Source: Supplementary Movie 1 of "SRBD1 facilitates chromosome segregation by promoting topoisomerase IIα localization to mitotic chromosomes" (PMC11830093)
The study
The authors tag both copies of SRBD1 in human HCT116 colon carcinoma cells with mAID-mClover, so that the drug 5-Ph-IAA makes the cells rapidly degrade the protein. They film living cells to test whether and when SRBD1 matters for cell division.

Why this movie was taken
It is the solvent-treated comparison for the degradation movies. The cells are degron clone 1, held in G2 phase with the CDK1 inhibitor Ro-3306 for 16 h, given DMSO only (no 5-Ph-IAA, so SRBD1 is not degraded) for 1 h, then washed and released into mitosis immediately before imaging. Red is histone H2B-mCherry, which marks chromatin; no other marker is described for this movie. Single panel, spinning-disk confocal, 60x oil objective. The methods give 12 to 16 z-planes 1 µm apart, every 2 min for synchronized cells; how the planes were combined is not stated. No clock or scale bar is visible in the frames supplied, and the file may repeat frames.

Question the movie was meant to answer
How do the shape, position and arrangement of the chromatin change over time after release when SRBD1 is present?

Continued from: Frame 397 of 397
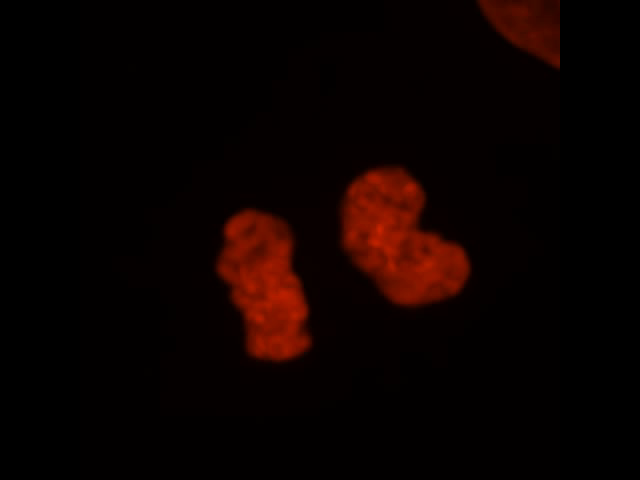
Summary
Cell division depends on compacting the replicated genome, attaching sisters to opposite spindle poles, and releasing cohesion only when attachment is complete. H2B-mCherry shows the chromatin part of this; envelope, spindle and cohesin are inferred. Each image repeats about six times, giving 67 distinct images; if they are 2 min apart, the movie spans about 132 min. The cell began with a G2-like nucleus (frame 1) and formed chromosome rods in prophase (frames 50–62, about 18–22 min). The nuclear outline broke up near frame 74 (26 min), probably as the envelope failed, and chromosomes formed a rosette by frames 80–92 (28–32 min). They then reshuffled for about an hour, probably while kinetochores gained and lost attachments, before a plate was recognisable at frame 278 (94 min). Sisters began parting in the next image, frame 284 (96 min), as expected when separase cleaves cohesin, and were fully apart by frame 302 (102 min). Chromatin rounded up by frame 332 (112 min) while the sets were still moving apart, then decondensed into two lobed daughter nuclei by frame 397.

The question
With SRBD1 present, chromatin changes from one diffuse nucleus to distinct rods (frames 1–62), a mobile ring-like array (74–128), a band that turns and narrows unevenly (152–236), a plate (278), two separating sets (284–320) and two decondensing nuclei (332–397). Arms stay distinguishable through prometaphase, and sisters part without persistent bridges, laggards or detectable micronuclei.

The movie answers the descriptive question clearly for this cell. It answers only partly for the population: it follows one dividing cell and its real timing is estimated. The prophase nucleus has a nearly chromatin-free dark interior and some chromosomes fade in place, so the images probably show a thin slice of the cell, and stray chromatin at other depths could be missed. The movie alone cannot show that SRBD1 causes this behaviour. In the matching degradation movie of the same clone (Supplementary Movie 3), one cell builds a plate but its chromatin then collapses into a joined mass instead of two clean sets, which is the contrast this control is for.

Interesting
1. Alignment was long and reversible: the band formed, loosened and re-formed along new axes (frames 128–236), and about 70 min passed from loss of the nuclear outline to sister separation. Two other SRBD1-proficient cells released from Ro-3306 in this study took roughly 80–95 min at the same assumed interval, so slow alignment is probably not peculiar to this cell. Ro-3306 release, imaging stress or the cell line could cause it; in RPE-1 cells most released cells finish mitosis within about 70 min of washout [PMC12112338], so release alone need not slow it this much. I am confident of the reshuffling, less so of its cause. Filming unsynchronised cells with tubulin, centrosome and kinetochore markers at lower light, plus Mad2 to report the checkpoint, would test this.

2. The daughter nuclei were lobed, and one kept a deep poleward cleft (frames 332–397). Chromatin wrapping around a centrosome could mould it. In a tubulin-labelled control cell from the same study (Supplementary Movie 5), daughter nuclei curve around a microtubule focus on their poleward side, which makes this cause likely though still unshown here. Labelling centrosomes and lamin, or depolymerising microtubules after anaphase, would test this.

3. The neighbour's visible part stayed interphase-like throughout. It may have escaped the G2 block or been in another cycle phase, or may recover slowly. I am fairly sure it did not divide during the movie, but its state is unknown. A FUCCI reporter or cyclin B1 imaging across many released cells would distinguish these possibilities.

